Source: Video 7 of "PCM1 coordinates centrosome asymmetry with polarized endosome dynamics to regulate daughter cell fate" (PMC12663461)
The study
The authors film radial glia progenitors, the neural stem cells of the embryonic zebrafish forebrain, as they divide, and test what the pericentriolar material protein Pcm1 does in these divisions and in daughter cell fate.

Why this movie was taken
It is the add-back condition in a set that also has control morpholino, pcm1 morpholino and pcm1 knockout embryos. The embryo, about 24 hpf, was co-injected with a translation-blocking pcm1 morpholino and pcm1 mRNA. Blue: cell membranes (Myr-TdTomato). Green: centrosomes (centrin-GFP). Magenta: endosomes containing internalized Notch ligand Delta D (Dld), labelled with an Atto647N-conjugated antibody. Single panel, opening with a title card; printed axes show basal up and posterior right. Each frame is a live confocal maximum projection, given as 8 planes 1 µm apart, with a stated scanning interval of 30 s (the related figure legend gives 5 planes and 12 s). A clock in minutes is printed, reading 20 min at the end. Scale bar 5 µm.

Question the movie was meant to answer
Where are the Dld endosomes over time in a dividing progenitor of this co-injected embryo, relative to its anterior-posterior axis?

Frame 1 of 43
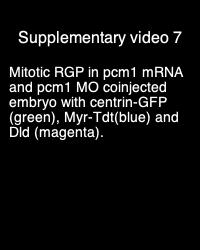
Radial glia progenitors are the neural stem cells of the embryonic forebrain: elongated epithelial cells that round up and divide near the ventricular, apical surface. Many divide asymmetrically, leaving one self-renewing daughter and one that differentiates. Notch signalling helps set that difference. Delta D on one cell activates Notch on its neighbour, and Delta D taken into endosomes can be shared unequally at division. In earlier zebrafish work, these endosomes were carried by dynein along microtubules and went preferentially to the posterior daughter, which tended to become the Notch-high, self-renewing cell.

Pcm1 scaffolds centriolar satellites and supports pericentriolar material, so it could link the spindle poles to this traffic. Here the morpholino blocks translation of endogenous pcm1 while injected mRNA resupplies it. If loss of Pcm1 disturbs endosome placement, its return should restore a posterior bias, arguing that the morpholino effect is specific. Centrin-GFP will mark the poles, Myr-TdTomato the cell outline and cleavage, and the anti-Dld antibody only ligand that has been internalized.

The progenitor's state is still unknown, because this frame is the title card. It identifies a mitotic progenitor in a co-injected embryo but shows no cell, so mitotic stage and starting endosome distribution must wait.

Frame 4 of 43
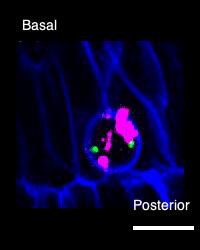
The progenitor has rounded up against the apical surface while its neighbours stay elongated, and it has a bipolar arrangement for division. Its two centrin-GFP centrosomes sit on opposite sides of the cell, one anterior and one posterior, so the spindle axis probably lies roughly along the anterior-posterior axis and parallel to the ventricular surface. The membrane shows no furrow, which fits prometaphase or metaphase, although without a chromosome or spindle marker the exact stage is a guess.

Internalized Dld is already uneven before cleavage. The largest endosome cluster occupies the posterior-basal side and reaches the posterior centrosome, while a smaller cluster lies apical to the anterior centrosome and a thin streak runs near the middle, slightly anterior. Dynein carrying endosomes toward the posterior pole could produce this, but so could ligand taken up there earlier. Their apparent contact may be overlap in projection, and part of the large cluster, at the cell's basal edge, could belong to a neighbour.

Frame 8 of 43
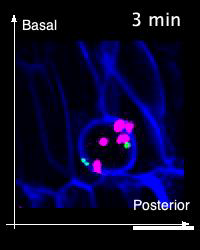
The progenitor is still before cleavage, with no furrow in its rounded outline, but its spindle is probably turning and perhaps lengthening. The anterior centrosome drops apically, mostly around 2 min, and ends against the anterior-apical cortex, while the posterior one shifts little. The pole-to-pole line is therefore tilted, though still mainly anterior-posterior. Cortical dynein pulling on astral microtubules could do this, and the wider spacing could be early anaphase or just rocking in depth. The anterior pole resolves into two centrin dots, as expected for a centriole pair.

Endosomes keep their posterior bias while rearranging. The large posterior-basal cluster separates into distinct bodies, one staying beside the posterior centrosome, which makes a link to that pole more plausible but does not prove it. The apical-anterior cluster remains near its own pole. A round Dld body appears between the poles as the thin streak there disappears, perhaps by clustering or by movement in depth.

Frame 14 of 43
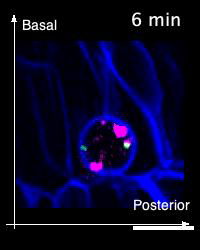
The progenitor is still before cleavage, probably in metaphase, and its spindle is rocking rather than elongating. The anterior centrosome first moves inward, then returns toward the cortex and shifts basally, mostly near 6 min, so the pole-to-pole line is almost level with the anterior-posterior axis again. Because the poles drew closer before respreading, the early anaphase I suggested last time is unlikely. Astral microtubules pulled by cortical dynein could produce such corrections.

Dld endosomes move much faster than the outline changes. The mid-cell body vanishes around 4 min as the posterior-basal cluster consolidates, so it may have joined that cluster, though exchange in depth is possible. Bodies then appear briefly along the posterior and anterior cortex before the signal resolves into a large posterior-basal cluster, a smaller apical-anterior one and a little Dld overlapping the posterior centrosome. The anterior cluster did not follow its pole basally, arguing against a rigid tether there. The posterior bias persists but is incomplete.

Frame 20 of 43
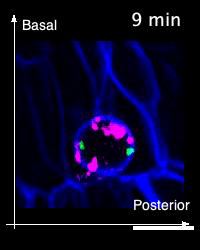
The progenitor is still before cleavage, probably in late metaphase, while its Dld endosomes exchange between compartments without losing their posterior bias. Around 7 min the posterior centrosome shifts apically, and the poles settle farther apart against opposite sides of the cell. This may be spindle stretching ahead of anaphase, but the outline is only slightly wider and shows no furrow.

The large posterior-basal cluster persists and, from about 8 min, enlarges as bodies near the basal side gather into it. The anterior pool is less stable: it spreads along the cortex, breaks into bodies that pass through the anterior half, disappears apically, then reappears there and along the anterior cortex by 9 min. Elongated bodies and quick displacements fit motor transport on microtubules, though movement in depth could mimic them.

The posterior centrosome keeps Dld against it until about 7 min, then loses that contact as it moves apically; by 8–9 min a compact body lies just basal to it. The anterior centrosome overlaps Dld clearly only around 7 min. A pole link is therefore longer-lived posteriorly, but not permanent. The endosome-poor centre probably reflects exclusion by the spindle and chromosomes.

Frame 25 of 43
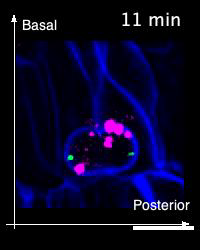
The progenitor has probably entered anaphase. From about 10 min the cell stretches along its anterior-posterior axis and flattens, while its centrosomes move about a quarter farther apart. Both poles advance by similar amounts from the cell's centre; the anterior one only seems to lead because the whole tissue drifts anteriorly. Unlike the earlier rocking, this separation comes with lasting cell elongation, fitting anaphase B: sliding midzone microtubules and cortical dynein drive the poles apart. By 11 min the basal membrane dips slightly near the middle, possibly the first furrow; the apical side stays smooth.

Dld endosomes now enter the formerly endosome-poor centre. The anterior pool moves inward past its centrosome, elongates and seems to split before Dld reappears at the anterior-apical cortex, while a body separates from the large cluster and sits just posterior of the middle. The emerging central spindle may provide tracks, as it does for endosomes in fly sensory precursors (PMC5467175). Most Dld remains posterior, but the large cluster now overlaps or lies beyond the basal membrane as the cell flattens, strengthening my earlier caution that some may belong to a neighbour.

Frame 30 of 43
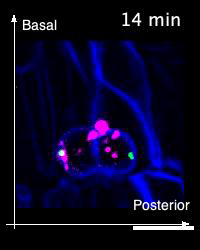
The progenitor is now in cytokinesis, with its furrow advancing mainly from the basal side. The shallow basal dip deepens from about 12 min, and by 14 min membrane spans the middle, with a slight apical indentation. This basal-to-apical order is common in neural stem cells, where it leaves the intercellular bridge at the apical membrane (PMC9603694). Actomyosin contraction probably drives it. The centrosomes separate a little further, about equally from the cell's centre, and the two halves look similar in size; final abscission cannot be judged.

The largest Dld cluster moves from the posterior-basal cortex to the basal end of the furrow, about a fifth of the cell's length, perhaps drawn along with the ingressing cortex. It now straddles the furrow, partly outside the outline, so I can no longer assign it to the posterior half, and the bias is uncertain. Dld in the centre resolves into two or three discrete bodies on the posterior side of the partition, perhaps released from central-spindle tracks. The anterior pool fades at 12–13 min, then reappears around the anterior centrosome and along its cortex, so that daughter also appears to receive Dld, unless some signal lies in a neighbour.

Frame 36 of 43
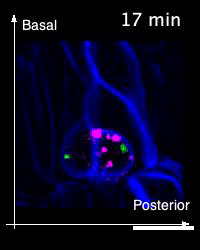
The two daughters are finishing cytokinesis and beginning to relax from their mitotic shape, and they do so differently. The partition now runs straight from basal to apical, and the slight apical indentation has flattened; abscission still cannot be judged. From 16 min the anterior daughter rises basally into a point, toward a membrane strand that stands over the pair, while the posterior one narrows slightly but stays a dome of unchanged height. The posterior centrosome also moves inward and basally and the anterior one slightly inward, bringing them closer together, as expected once the spindle disassembles and cortical pulling eases.

Visible Dld becomes strongly posterior. A distinct body in the anterior daughter moves to its centrosome and then the anterior cortex, overlapping or crossing the outline at 16 min, and is not seen afterwards. It may have left the imaged depth or belonged partly to a neighbour; rapid degradation seems less likely. The posterior daughter keeps several bodies, which spread along its basal cortex and toward its apical side, probably on reorganizing interphase microtubules. The largest cluster stays at the basal end of the partition, so its ownership remains ambiguous, but the posterior bias no longer depends on it.

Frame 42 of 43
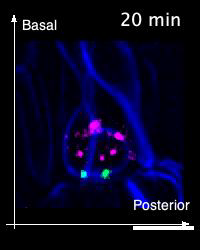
The two daughters are restoring interphase apical-basal polarity. Between 17 and 19 min both centrosomes leave their mitotic positions, run apically along the outer sides, then converge near the apical end of the partition and stay there. This may be a microtubule-driven return to the apical surface, where centrosomes serve as basal bodies for cilia in interphase progenitors, though no cilium is visible. Alternatively, they may be moving toward the cytokinetic bridge before abscission, as in another zebrafish epithelium (PMC8933627). The anterior daughter's basal point lengthens until it meets the membrane strand that has stood over this cell since the first frames, while the posterior one stays dome-shaped. That hints at a retained basal process, as dividing human radial glia keep theirs (PMC5290330), unless the strand is a border between neighbours.

Dld remains biased posteriorly, with a large basal body and two smaller central ones in that daughter. But a body at the partition around 18 min is followed by a distinct one inside the anterior daughter. It probably came from another depth or lay beside the partition; transfer through an unsevered bridge is less likely. The largest cluster vanishes in one frame near 18 min and is back by 19 min, probably an excursion in depth. It then lies on the anterior daughter's tapering basal edge, outside the posterior daughter, so its owner is unresolved. One cell cannot establish rescue.

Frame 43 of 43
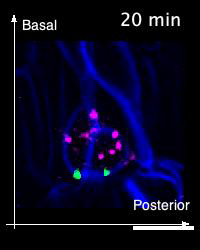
The daughters end the movie as two closed neighbours with Dld endosomes still moving and more distinct bodies in the posterior one. There, the large basal body has given way to two smaller ones beside two little-changed central bodies, making four; fission or separation of clustered endosomes is likely, though arrival from another depth is possible. In the anterior daughter, the central body is gone and one lies at the anterior cortex, perhaps the same endosome carried there. Both centrosomes remain apical, but the anterior one has shifted slightly away from the partition.

The largest cluster has shrunk and shifted basally, leaving fainter signal at the partition's basal end. It still lies along the anterior daughter's tapering basal edge, so that daughter could hold it, as could a cell outside the pair. The posterior bias is therefore clear by body count but uncertain by total Dld. It is compatible with pcm1 mRNA restoring directional trafficking; showing rescue, or daughter fate, needs quantified divisions against the morphant.

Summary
Radial glia progenitors divide at the ventricular surface, and Dld endosomes carried on microtubules can be shared unequally, biasing Notch signalling between daughters. From the first minutes to about 9 min, this rounded progenitor was probably in prometaphase to metaphase. Its centrosomes faced anterior and posterior and rocked, and their spacing fluctuated before widening at about 7–9 min. Dld lay mostly posterior-basal, with a smaller, unstable anterior pool and a centre usually poor in endosomes.

From about 10 min the cell and pole spacing lengthened, probably in anaphase, with both poles advancing about equally, and Dld entered the centre. A mainly basal furrow deepened from 12 min, and membrane spanned the cell by 14 min, while the largest Dld cluster moved from the posterior-basal cortex to the furrow's basal end. Several bodies stayed in the posterior daughter while anterior Dld faded, so the bias looked strongest near 17 min. Between 17 and 19 min both centrosomes moved to the apical side near the partition. By 20 min the posterior daughter held four distinct bodies, and the anterior daughter had at least one at its cortex, with fainter signal near the partition.

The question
Dld endosomes lay mainly posterior before cleavage (frames 4–20; roughly 60–70% of projected Dld area at frames 4, 8, 14 and 20), moved partly to the centre in anaphase (frame 25), and were then more numerous in the posterior daughter (frames 36 and 43). Before cleavage the bias rested mostly on one large cluster; after it, the posterior daughter led even without that cluster. The bias was incomplete, because an anterior pool recurred and the anterior daughter ended with Dld.

The movie answers the question partly. Positions are clear, but the largest cluster straddled the basal end of the partition from about 14 min and later lay along the anterior daughter's basal taper, so total Dld per daughter is uncertain. Projection hides depth. In the companion movies, one cell each, the control's posterior daughter ended with more Dld bodies, the morphant had bodies in both daughters, and the knockout's largest cluster sat in the anterior daughter. The result is compatible with pcm1 mRNA restoring the bias, but one division cannot show rescue.

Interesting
1. The anterior daughter tapers basally from 16 min, toward a membrane strand present over the cell throughout, while the posterior one stays dome-shaped. The anterior daughter may inherit or regrow the basal process, and the largest Dld cluster might sit within it. Confidence in the shape difference is high, in inheritance low. Sparse membrane labelling with full-depth stacks, followed to daughter fate, would test both.

2. Dld stays against the posterior centrosome until about 7 min, then leaves it before anaphase, and overlaps the anterior one only in short episodes. Dld enters the centre around anaphase. Posterior bias may therefore begin with capture at one pole and be passed on through the central spindle. Confidence is moderate for the timing, low for the mechanism. Faster volumetric tracking with a microtubule marker, plus acute dynein or kinesin inhibition, would test it.

3. Both centrosomes reach the apical side near the new partition within about two minutes. This could rebuild apical junctions or cilia, or serve abscission, since centrosomes move to the cytokinetic bridge in another zebrafish epithelium (PMC8933627). The control cell's centrosomes showed no such convergence by the end of its movie, so the move may vary between cells. Confidence is high for the movement, low for its purpose. Imaging ZO-1, Arl13b and a midbody marker while perturbing microtubules would test it.

